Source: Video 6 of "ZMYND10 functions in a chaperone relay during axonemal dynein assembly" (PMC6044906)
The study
Zmynd10 was already suspected of helping to assemble axonemal dyneins, the motors of motile cilia and flagella. The authors use CRISPR to make Zmynd10 mutant mice and examine several tissues with motile cilia or flagella, including brain ependyma, airway, oviduct, testis and sperm.

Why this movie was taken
It is the wild-type littermate control for a companion movie of sperm from a Zmynd10 CRISPR founder mutant. Mature sperm were extracted from the epididymis of a 5-month-old wild-type mouse and placed in methylcellulose, used to slow them down. High-speed video microscopy; a single greyscale panel with no fluorescent marker described. The file has 302 frames of 294 by 178 pixels. The frame rate, real duration and scale are not stated, and no clock or scale bar is visible in the two frames checked. The paper does not identify the large blurred dark objects in the field.

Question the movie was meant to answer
How do wild-type epididymal sperm and their flagella behave under these conditions, as a reference for the mutant?

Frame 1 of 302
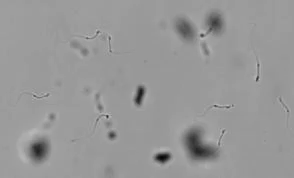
Mature mouse sperm lie scattered in viscous methylcellulose, each a motile cell built around one flagellum. The head carries the condensed paternal genome. Behind it come the midpiece, thickened by its mitochondrial sheath, and the long, tapering principal piece. In a working flagellum, ATP-driven outer and inner dynein arms slide neighbouring microtubule doublets past each other, and structural constraints and switching of dynein activity along and around the axoneme turn that sliding into travelling bends. These dyneins are preassembled in the cytoplasm during sperm development, the step in which Zmynd10 is suspected to act. Wild-type cells should therefore show what an intact motor set can do against this load.

About nine sperm are in view, several with a thicker proximal segment running into a thin tail. A dark dot often marks the far end of that segment, probably the annulus region, perhaps with a retained cytoplasmic droplet. The flagella range from nearly straight to curved, and one is sharply angled at this junction. These shapes could be different phases of beating or fixed bends, so one frame cannot establish motility. Some tails fade where they leave the focal plane, so apparent shortness need not mean a defect. The large blurred bodies remain unidentified.

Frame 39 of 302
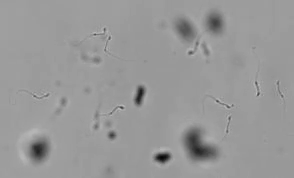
The wild-type flagella are beating, so their dynein-driven axonemes can bend against methylcellulose. The leftmost sperm shows this most clearly: its midpiece curves one way, reverses into a hook by about frame 18, and regains its first curvature by 37–39, a cycle of about 31 frames. Such reversals fit dynein activity switching between opposite sides of the axoneme.

Beating does not propel every cell equally. The central sperm, the one near the paired dark bodies and the two nearest the right edge each advance head-first by more than a midpiece length. By contrast, the leftmost sperm and the one lying above the L-shaped body bend their midpieces while their heads stay put. Held heads would explain this, since mouse sperm are known to stick to chamber surfaces by the head (PMC4354980), although nothing holding them is visible here.

The sharply angled sperm keeps its kink while its midpiece merely tilts by about 20 degrees, favouring a fixed bend near the annulus over a beat phase. Most blurred two-dot forms also flex and drift, so they are probably sperm outside the focal plane. One beside the paired bodies stays still, as do the large dark bodies.

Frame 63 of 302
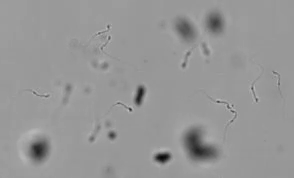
The wild-type sperm are turning repeated bends into forward thrust, and bends move from head toward tail. In the central cell, the midpiece arches, straightens, then hooks sharply just behind the head. By frame 63 that bend has passed back to about the annulus while the head has straightened and moved forward. Dyneins probably drive sliding in successive segments, so each bend pushes rearward on the methylcellulose; at this scale viscosity dominates, and travelling waves give net thrust.

The sperm near the paired dark bodies gains about a midpiece length: each hook swings its head aside, then the heading swings back, so its path stays nearly straight. The rightmost and lower right-hand cells also advance. The sperm beside the L-shaped body swims until its head nearly reaches that of the sperm above it, which keeps bending around a head that has not moved since frame 1.

Tempo varies: the rightmost cell and the blurred sperm below the central one repeat a hook about every 16 frames, whereas the leftmost cell needs about twice as long and still makes no headway. The kinked sperm keeps its bend and turns slowly around a nearly stationary head.

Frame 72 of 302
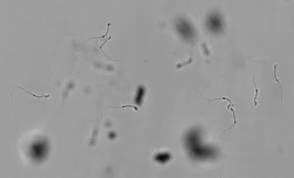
The axonemes send one bend out along the tail and start the next behind the head, so the beat repeats. In the central sperm, the bend that had reached the annulus leaves the midpiece by about frame 67; the midpiece then lies nearly straight, and by frames 71–72 arches again just behind the head. The head advances nearly half a midpiece length, to the edge of the rod-shaped body, though touching is unproven.

The sperm near the paired dark bodies hooks behind its head from about frame 65, and the bend reaches the annulus by 72. The head swings sideways, as it did at 43 and 55; its heading recovered after those strokes, so this swing is probably part of the beat rather than a lasting turn. Both right-hand sperm straighten and advance.

The leftmost cell bends well down its principal piece while its head stays put, favouring a held head over weak motors, although the holder is not visible. The swimmer near the L-shaped body reaches the head of the sperm above it by about 67–69 and stops gaining ground. Because that neighbour's head was already fixed, mutual hindrance cannot explain why it does not swim. The kinked sperm keeps its angle, while its upper neighbour passes a bend to the annulus with little advance.

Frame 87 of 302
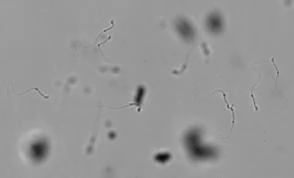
The sperm keep cycling through the same stroke: a hook forms behind the head, passes back to the annulus, and the midpiece straightens. In the lower of the two right-hand cells, the hook is sharp at frames 79–82, reaches the annulus by 85 and leaves the midpiece straight at 87, with the head farther forward.

The central sperm makes little headway beside the rod-shaped body. Its midpiece is straight at 75–77, then buckles behind the head until the head points almost crosswise at 87. The annulus moves forward while the head mostly swings aside, as expected if thrust continues against an obstacle, though a normal hook or steering bend could look similar. The rod does not move, so contact remains unproven.

The sperm near the paired bodies regains its earlier heading by 77–81, then hooks to the same side again, 17–19 frames after its last hook. Its hooks are one-sided in view, yet each swing is undone, so they do not turn the cell lastingly. The leftmost sperm passes a full bend to its annulus with its head still in place, strengthening the case for a held head over weak dyneins. The kinked sperm keeps its angle.

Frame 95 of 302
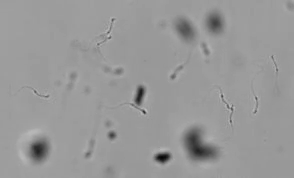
The central sperm now completes its stroke instead of staying buckled. Its hook opens and moves back from behind the head, and by frames 94–95 the midpiece is nearly straight with the bend at the annulus. The annulus hardly moves while the head swings out past the end of the rod-shaped body. This is the usual head-to-tail wave, so the crosswise head at frame 87 was probably a normal or steering hook; a push against the rod is not needed to explain it, though light contact remains possible.

The sperm near the paired bodies also unwinds its hook. Its heading swings back toward that of frame 81 while the head gains about a third of a midpiece length, so the stroke adds distance rather than a new direction. The lower of the two right-hand cells moves a little farther and starts another midpiece arch, so sliding is being reactivated near the head. In the leftmost cell the bend passes from annulus into principal piece while the head stays put: its distal axoneme also conducts the wave. The kinked sperm keeps its angle.

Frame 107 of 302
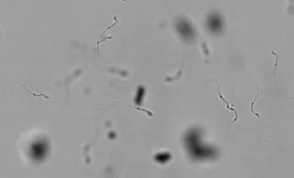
The central sperm turns its completed stroke into progress: the bend that stood at its annulus runs out along the principal piece while head and annulus both advance, by roughly a third to half a midpiece length, past the end of the rod-shaped body. Its midpiece arches only gently, then straightens by frames 103–105. Any contact with the rod is therefore not stopping it.

The lower right-hand sperm reverses its midpiece curvature: the arch of frame 95 straightens by 97–99, and an opposite hook forms behind the head at 101 and moves back. This fits dynein activity switching sides. By contrast, the sperm near the paired bodies hooks to its usual side, about 17 frames after its last hook, but keeps to the same average line, so a one-sided midpiece hook need not give a curved path.

The overlapping pair lie head to head, with tails trailing opposite ways. The lower midpiece bows strongly but neither head moves, so the lower cell also now behaves as if held, perhaps stuck to its neighbour. The leftmost sperm still bends around a stationary head, and the kink persists.

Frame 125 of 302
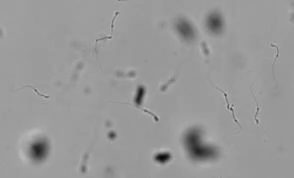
The wild-type sperm complete roughly one more beat, and the central cell shows how a single stroke becomes movement. A bend forms behind its head at 110–113, spreads along the midpiece at 116 and reaches the annulus by 119. As it enters the principal piece, the midpiece straightens and the head ends about two-thirds of a midpiece length farther on, along a slightly steeper heading. It was last straight at 103–105, giving a cycle of about 16 frames. Its strong hooks have come about twice as far apart, at 23, 58, 87 and 114, with gentler arches between, so bend amplitude probably alternates.

The rightmost sperm hooks to the same side at 110 and 125 and moves forward between, matching that 16-frame tempo. The sperm near the paired bodies repeats its hook after about 14 frames and gains three-quarters of a midpiece length along nearly the same line.

The leftmost cell conducts an equally complete wave from neck to principal piece without moving its head, again favouring restraint over motor failure. The overlapping pair flexes around a nearly fixed junction, and the kink persists.

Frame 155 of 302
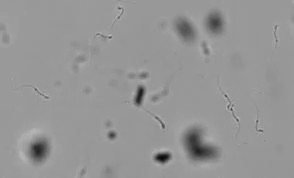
The sperm keep converting repeated midpiece bends into travel, but each cell runs at its own tempo. The central cell hooks behind its head at frame 130, passes the bend back and is straight by 140, then arches again by 155. Its head ends more than three-quarters of a midpiece length farther on, clear of the rod-shaped body. The rightmost sperm gains over a midpiece length and hooks about every 13–15 frames. The lower right-hand cell hooks to the same side at 130 and 155, with only a straight or slightly reversed midpiece between, and gains less, so its beat is slower, near 25 frames.

The kinked sperm shows no clear midpiece beat: its midpiece stays nearly straight while it turns about 25 degrees around its head with the angle near the annulus unchanged. An apparent bow at 150–155 appears where it crosses a faint stationary object. Its upper neighbour continues its steady advance by about half a midpiece length.

The leftmost cell reverses curvature and regains its shape within about 29 frames, its head still in place, and the overlapping pair's junction holds. Since all these cells are wild type, poor progress alone cannot indicate a dynein defect.

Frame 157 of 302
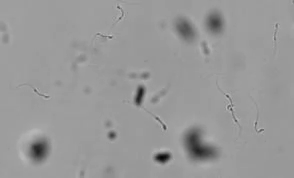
Each sperm is caught part-way through a stroke, and the cells are out of phase, so each axoneme appears to time its own beat. The cell above the kinked sperm changes most: the tight hook behind its head opens into a broad arc along the midpiece, as expected when active sliding spreads tailward. The lower right-hand cell's hook also rounds out; its annulus moves toward the bend while its head stays nearly level, so this part of the stroke gives little headway.

The central and rightmost sperm are instead straightening their midpieces, and their heads edge forward, although straightening itself accounts for part of that gain. The leftmost cell's midpiece begins to curve with its head in place. The overlapping pair's tails shift around a fixed junction, and the kink persists. Two frames are too short to revise any tempo.

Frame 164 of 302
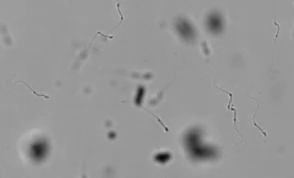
The flagella carry their bends from midpiece to annulus, and this opens the neck quickly without always carrying the cell forward. In the lower right-hand sperm, the hook unrolls between frames 157 and 161 and leaves a straight midpiece angled at the annulus. The head swings outward while the annulus stays nearly still, so most of its gain is straightening, with propulsion perhaps following as the bend enters the principal piece. The cell above the kinked sperm likewise moves its arc to the annulus, which swings sideways as the head edges forward.

The central sperm, already straight, glides about a fifth of a midpiece length, head and annulus together, so this is real translation. The rightmost cell starts a new bend behind its head.

In the overlapping pair, the upper cell's midpiece straightens as a sharp bend appears at its annulus, yet the junction holds, as it should if the upper head is still held and the lower one stays against it. The leftmost cell's midpiece bows, then straightens around a fixed head, and the kink persists.

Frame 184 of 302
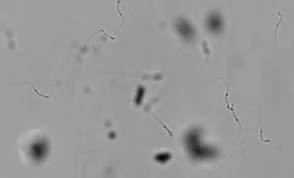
The flagella complete about one more cycle, and the central sperm shows where in the stroke its progress comes from. Its midpiece buckles at about frame 171, so the annulus moves up while the head stays put. As the bend passes back and the midpiece straightens at 177–181, the head is pushed ahead. Both end about half a midpiece length farther on, so this is net translation.

The lower right-hand sperm straightens, advances by a similar amount and hooks sharply again at 181–184. That is about 26 frames after its hook at 155, supporting its slower tempo.

Blurred sperm above and below the rod travel in different directions while the dark bodies stay still, so they are probably swimming rather than being carried by flow.

The leftmost cell arches at 171–174, then recovers by 184; its head dips and returns, suggesting a pivot. In the upper cell of the overlapping pair, the annulus bend passes into the tail, yet the junction holds. The kink persists.

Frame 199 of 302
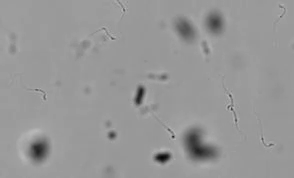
The flagella complete another beat, and the lower right-hand sperm breaks its own rhythm: it hooks at frame 184, straightens by 187–191 and hooks again the same way by 199. Its earlier hooks came about 25 frames apart, so this stroke, after about 15, is early. The axoneme can evidently restart a bend before its usual interval. The rightmost cell repeats its hook after about 13 frames, its annulus advancing over half a midpiece length.

The leftmost cell shows how its restraint behaves. As its neck hooks at 197–199, the head is drawn back and dips by less than a fifth of a midpiece length, a small give beside the wide swings of its annulus in each beat. A point attachment that lets the head pivot would fit.

The central sperm's annulus advances about twice as far as its head, shortening the visible midpiece while the head becomes a compact dot. This probably reflects bending or rolling out of plane; free mouse sperm are known to roll in time with the beat (PMC4354980). The two blurred cells beside the rod still move oppositely, supporting swimming. The overlapping pair's junction and the kink persist.

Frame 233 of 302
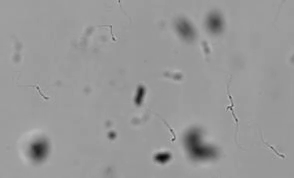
The flagella keep cycling, but the same beat now carries some wild-type cells out of view while leaving others in place. The rightmost sperm and the kinked cell's upper neighbour swim head-first out of the field until mainly tail remains. The lower right-hand sperm hooks at frame 199, straightens by 205–210, hooks again by about 220 and is nearly straight at 233, gaining about a midpiece length. That 21–22 frame spacing is longer than its early stroke and closer to its usual tempo.

The central sperm loses its steady progress: its neck keeps flexing while its head stays beside the L-shaped body. An obstacle or out-of-plane motion could explain this better than motor failure.

The kinked sperm keeps pivoting around its head, at the steady rate it has held since frame 1, about 0.75 degrees per frame, with its angle almost unchanged. This favours a fixed bend that turns weak tail thrust into rotation. The leftmost cell straightens, reverses and hooks again by 222–227 without net travel. The overlapping pair's junction holds, while the two blurred sperm beside the rod separate further, again favouring swimming over flow.

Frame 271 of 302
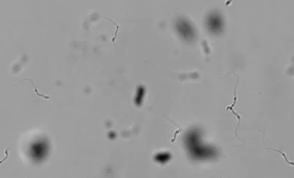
The flagella now mainly redirect or export cells, and the central sperm's stall is better explained as a turn. It hooks to the same side at frames 239 and 258, and by 265 the second bend reaches its annulus. Each hook is followed by an opposite curve behind the head, at about 245 and 267–271, so dyneins on both sides probably act, with one side favoured. The head hardly moves, but the midpiece swings round to lie at a steep angle to the trailing tail. In other work, mouse sperm with asymmetric beats that do not roll swim in circles (PMC4354980); an obstacle remains possible.

The lower right-hand sperm hooks at 246–252, about 27 frames after its last hook, then straightens and carries its head out of view. Another sperm appears at the lower left edge, and one noses in head-first beside the paired bodies.

The leftmost cell passes through a full reversal and regains its bowed shape between 246 and 271, still without net travel. The kinked sperm keeps pivoting about its head at nearly the same angle, and the overlapping pair's midpieces zigzag around their fixed junction. The blurred sperm beside the rod keep separating, consistent with swimming.

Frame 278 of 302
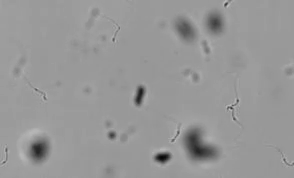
The central sperm's stroke runs on into the tail, so its axoneme is still conducting bends while the cell goes nowhere. The bend at its annulus moves into the proximal principal piece between frames 271 and 278. The midpiece, S-shaped at first, straightens, yet the head stays put. Stalled conduction therefore does not explain the missing progress; an obstacle or out-of-plane thrust could.

The leftmost cell shows one bend following another: its annulus straightens while a sharp new hook forms behind the head, which swings down and back as it did at 197–199. New sliding near the neck is probably replacing the bend that has moved tailward.

The lower right-hand sperm, its head out of view, curves its midpiece again roughly 25 frames after its previous hook, supporting its slower tempo. In the lower cell of the overlapping pair, the bend leaves the annulus for the tail, but the junction holds. The kink persists, with its apex shifting around a nearly fixed head.

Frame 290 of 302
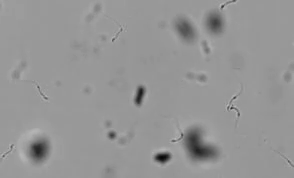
The central sperm repeats its favoured stroke: a new bend forms behind the head at frames 280–282 and sharpens at the annulus by 288–290, curving the same way as the bend that reached the annulus at 263–265. A cycle of about 26 frames, longer than its previous one, shows that the beat is slowing or irregular here. The main hook keeps recurring on one side, which supports a biased beat, although the midpiece also curved the other way at 267–273. Its head again stays put while the annulus swings toward the L-shaped body, so this phase gives no headway; contact is unproven.

In the leftmost cell, the neck hook broadens into an arch and reaches the annulus by 290, leaving the midpiece straight. That completes the handover inferred at 278, still without travel.

Propulsion persists elsewhere: the sperm entering head-first beside the paired bodies brings its midpiece into view, and the lower-left cell straightens and gains about half a midpiece length. The lower right-hand cell straightens on its way out. In the overlapping pair, the lower midpiece arches as the upper one straightens, yet the junction holds. The kink also persists.

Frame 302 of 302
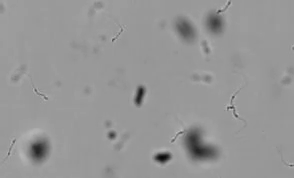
The axonemes are still switching sides and passing bends tailward as the recording ends. The central sperm's midpiece curves one way at frame 290, is straight by about 296 and arches the opposite way behind the head by 298–302. The same opposite curve followed its hooks at about 245 and 267–273, so its beat is two-sided but biased, and dyneins probably act on both sides in turn. Its head again stays put.

The leftmost cell regains its opposite bow at 294–297 and is S-shaped by 302, still without travel. The lower right-hand cell now bends sharply at its annulus on its way out, and the lower cell of the overlapping pair straightens its midpiece while its tail sweeps across, yet the junction holds. The kink persists, and the kinked cell has by now turned about 225 degrees around its head.

The sperm beside the paired bodies gains nearly half a midpiece length, and the lower-left cell bows, straightens and advances with its annulus following. These wild-type sperm therefore beat widely under this load, but not all progress, so flagellar waveform is a fairer comparison with the mutant than displacement alone.

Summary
Mouse sperm swim when axonemal dyneins slide microtubule doublets and that sliding is turned into bends travelling along the flagellum. These wild-type cells do this against methylcellulose throughout the recording. A bend usually forms behind the head, passes along the midpiece to the annulus and enters the principal piece as the midpiece straightens. Tempo differs between cells: about 15 frames per cycle in the rightmost sperm, 22 in the kinked sperm's upper neighbour, 25 in the lower right-hand cell and 29 in the leftmost, and several flagella reverse curvature. Dyneins themselves are not visible; their switching is inferred.

Progress depends on whether the head is free. Free cells gain roughly 1.5–3.5 midpiece lengths per 100 frames. The central sperm advances until about frame 199, then beats and turns with little headway at 233–302. The rightmost cell and the kinked sperm's upper neighbour swim out by 233, and the lower right-hand cell brings its head out of view by 271. The leftmost cell and the upper cell of the overlapping pair beat just as fully with heads fixed from frame 1, so they are probably attached. The kinked cell pivots about its head. New swimmers enter late.

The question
Wild-type epididymal sperm beat actively and widely in methylcellulose, pass bends from head to tail, and often swim head-first. The movie shows this clearly: the central cell shows stroke and advance at 39–72 and 110–125, the leftmost conducts complete waves at 79–125, and several cells leave the field by 233–271. It answers only partly as a quantitative reference. Without frame rate or scale there is no beat frequency or speed, cells are few, and many move out of focus. Held heads also stop wild-type cells from progressing, so immobility of position alone would not show a dynein defect. In the companion mutant movie nearly everything stays still, and one cell mainly swings around in place, which contrasts with the travelling bends here; one field of each is not a count.

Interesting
1. The kinked sperm keeps its tail bent to the same side while its midpiece, with no clear beat of its own, rotates about 225 degrees at a steady rate around a nearly stationary head (frames 1–302). A fixed bend at the annulus may turn weak tail thrust into rotation around an attached head. In other work, bent mouse sperm with retained cytoplasmic droplets have immotile midpieces but motile principal pieces (PMC9941515), and head-tethered mouse sperm spin (PMC4354980). The rotation is clear, the cause uncertain. Test: stain droplets and annulus septins, and compare osmolarities.

2. One sperm swims up to another whose head is already fixed, reaches it by about 67–69, and stays head to head until 302 while both flagella bend. Mouse sperm are known to attach to each other at the head (PMC4354980), so adhesion is plausible, but overlap or a shared obstacle could mimic it. Test: three-dimensional imaging, membrane dyes and gentle shear.

3. One-sided hooks have different outcomes. The sperm near the paired bodies hooks to the same side about every 16 frames yet travels nearly straight at least to frame 169, whereas the central sperm turns at 239–302 while a stronger hook alternates with an opposite curve (about 245, 267–273 and 297–302). Rolling or the unseen tail bend may decide whether asymmetry steers; a calcium-dependent bias is possible. Test: calibrated three-dimensional recording with curvature tracking and altered calcium.

